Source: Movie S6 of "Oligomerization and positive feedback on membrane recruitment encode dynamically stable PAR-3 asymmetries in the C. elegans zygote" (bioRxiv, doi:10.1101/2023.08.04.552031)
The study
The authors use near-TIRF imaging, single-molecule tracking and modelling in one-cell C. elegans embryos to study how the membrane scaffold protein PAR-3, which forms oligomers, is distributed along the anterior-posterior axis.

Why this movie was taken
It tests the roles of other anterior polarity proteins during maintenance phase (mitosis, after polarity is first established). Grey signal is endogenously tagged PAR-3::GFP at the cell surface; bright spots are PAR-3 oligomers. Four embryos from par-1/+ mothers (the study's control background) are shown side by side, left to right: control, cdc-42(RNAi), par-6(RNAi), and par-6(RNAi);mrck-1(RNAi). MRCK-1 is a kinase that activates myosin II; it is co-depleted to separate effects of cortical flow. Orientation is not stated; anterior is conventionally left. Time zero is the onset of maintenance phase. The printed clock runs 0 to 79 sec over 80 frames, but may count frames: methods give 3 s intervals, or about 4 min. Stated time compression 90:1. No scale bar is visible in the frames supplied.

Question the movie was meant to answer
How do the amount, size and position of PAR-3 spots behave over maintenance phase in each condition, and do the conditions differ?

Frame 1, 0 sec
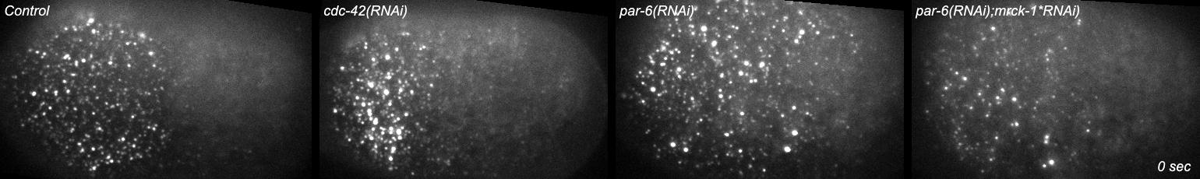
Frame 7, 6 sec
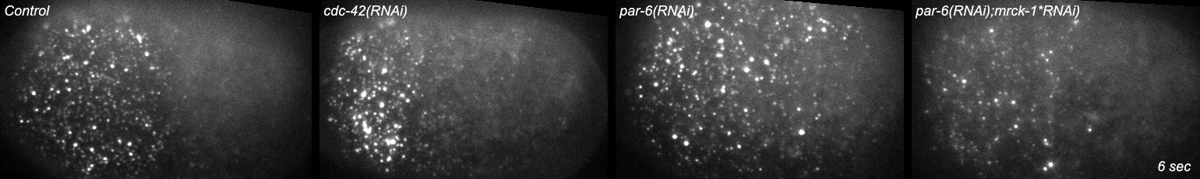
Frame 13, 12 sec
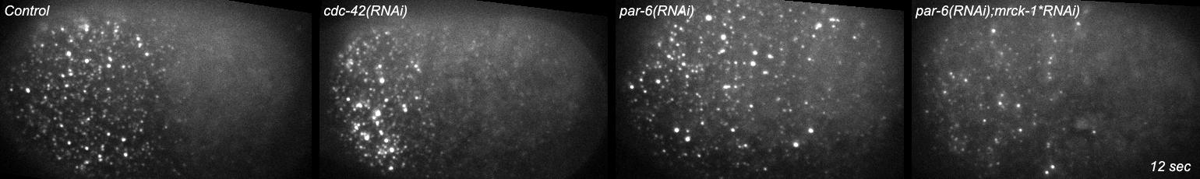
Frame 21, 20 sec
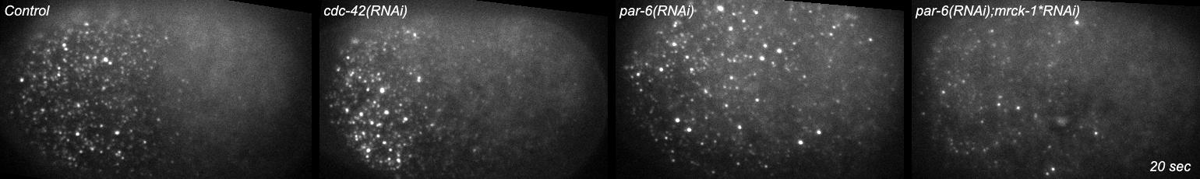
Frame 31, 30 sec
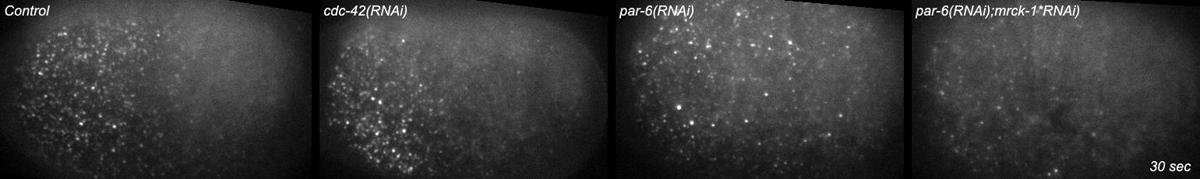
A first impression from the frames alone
PAR-3 oligomers form a circumferential file that dissolves early in maintenance. Several of the brightest oligomers lie in a nearly straight line across the short axis at mid-cell, in frames 1, 3, 5, 7, 10 and 12, while the spots around them are scattered. The line has mostly faded by about frame 16-20 without sweeping along the embryo. A shared linear structure could hold them: a relaxing pseudocleavage furrow, a membrane fold, or a circumferential actomyosin bundle. It would be notable with MRCK-1 depleted. It could mean that furrow-like cortex locally traps or stabilises PAR-3. The notes do not mention it. A chance alignment of about four to six spots is possible in one embryo.

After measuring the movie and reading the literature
PAR-3 line may mark a relaxing surface furrow
In one worm embryo of eight compared at the same stage, bright PAR-3 spots and a faint glow formed a line across the middle that faded within about a minute, most likely because a temporary crease in the cell surface was flattening out, although no marker of that crease was filmed.

The cause of this line is untested: no membrane or actomyosin marker was filmed, and the attempted positive control, Movie S1 around pseudocleavage, was confounded by dense spots. What follows concerns 1 of 8 embryos in Movies S6 and S7.

In the par-6(RNAi);mrck-1(RNAi) embryo of S6, PAR-3 spots form a column across the short axis at mid-cell in frames 1-13, with 5-7 of the 20 brightest spots in it. As a spot pattern it is marginal. A scan over all positions and angles is not significant. A brightest-spot test gives p of 0.002-0.008 in frames 7-13 but at least 0.15 in frames 1 and 4, re-counts the same spots, and reaches similar values in some frames of other embryos.

The better evidence is diffuse light. With spots masked, a ridge of 9.1 grey levels runs beneath the file. A glare model taken from bright spots elsewhere explains 2.9-3.9 of it. The rest, 5.2-6.2, is positive in 9 of 9 slices, and the line's columns remain the strongest in the embryo. The ridge fades to 1.7 by frame 19 without sweeping along the cell, which at 3 s per frame is about a minute.

Place and time fit the pseudocleavage furrow. The line sits at the posterior edge of the PAR-3 domain, and the authors set time zero at roughly the onset of furrow relaxation. Published work shows that the furrow's double membrane looks bright without protein enrichment, that filaments align there, and that the furrow then recedes. I infer a relaxing furrow or fold, about 60% likely; chance alignment with glare is the main rival, about 20%.

Trapping of PAR-3 cannot be judged. Simple tracking made band spots look shorter lived, gap-closed tracking equal or longer lived. With brightness matched there were four band spots per class: one of four lifetime comparisons favoured the band (p=0.04), and time to half brightness never differed. Band signal falls broadly with the anterior, although its upper part held until frame 13.

The second par-6;mrck-1 embryo, in S7, shows no clear repeat. The paper does not mention the line; Figure 7A appears to show it unmarked, and Figures 2, 8 and S6 do not plot it. The nearest known result is PMC6679585. What remains is one possible furrow signature in a PAR-3 movie, of low interest unless it recurs with a membrane marker.

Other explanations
1. Chance alignment of a few bright spots plus their glare: about 20%. For: non-significant scans, similar p values elsewhere, glare gives 2.9-3.9 of 9.1 grey levels, 1 of 8 embryos. Against: residual haze positive in 9 of 9 slices and highest in the embryo.
2. Circumferential actomyosin bundle with genuine PAR-3 accumulation but no fold: about 10%; not separable without a marker.
3. Local trapping or stabilisation of PAR-3: about 8%, untested in effect. Results conflict with tracking rules. Without gap closing, band spots look shorter lived (13 versus 28.5 frames, n=9 and 14, p=0.16). With gap closing they look equal or longer (33 versus 26, p=0.54; 47 versus 27.5, p=0.08; 76 versus 47, p=0.13), but they were brighter. Matched for brightness (n=4 band spots per class), 3 of 4 lifetime comparisons show no difference; one favours the band (p=0.04, dim spots, radius 5); time to half brightness does not differ in any (p=0.44-0.65).
4. Display or stitching artefact: about 2%; the ridge decays in a fixed panel.

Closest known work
Nearest: PMC6679585 (opened in passages). Same: apparent enrichment of membrane-associated molecules in the C. elegans zygote reflects membrane topology, and the double membrane of the pseudocleavage furrow is brightest; its time zero is also furrow relaxation. Differs: PH-domain and other probes, not endogenous PAR-3 in par-6;mrck-1. What is left as new: only a furrow-like PAR-3 line in one such embryo.
PMC5117871 (opened): circumferential filament alignment at the pseudocleavage furrow without local RhoA, myosin or formin increase; no PAR-3 file in passages read.
PMC13630317 (opened): furrow at the domain boundary that vanishes as tension drops; no PAR-3 spot file in passages read.
PMC10238861 (opened): PAR proteins and cortical flow; passages returned showed no furrow file.
PMC11383301 is the source preprint. PMC6053242, title and abstract only: model of the pseudocleavage furrow.

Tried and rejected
Line scan against a jittered null: not significant. First haze methods mixed in spot wings and did not rank this line first. t-scores for ridges were uninformative on smooth posterior cortex. Convergent flow onto the line: too few tracks. My earlier claim that trapping is contradicted by shorter lifetimes did not survive gap-closed tracking and is withdrawn. My earlier claim that glare does not explain the haze is narrowed: it explains about 32-43%. First glare model failed on a missing value and was rerun. S1 as positive control: confounded.

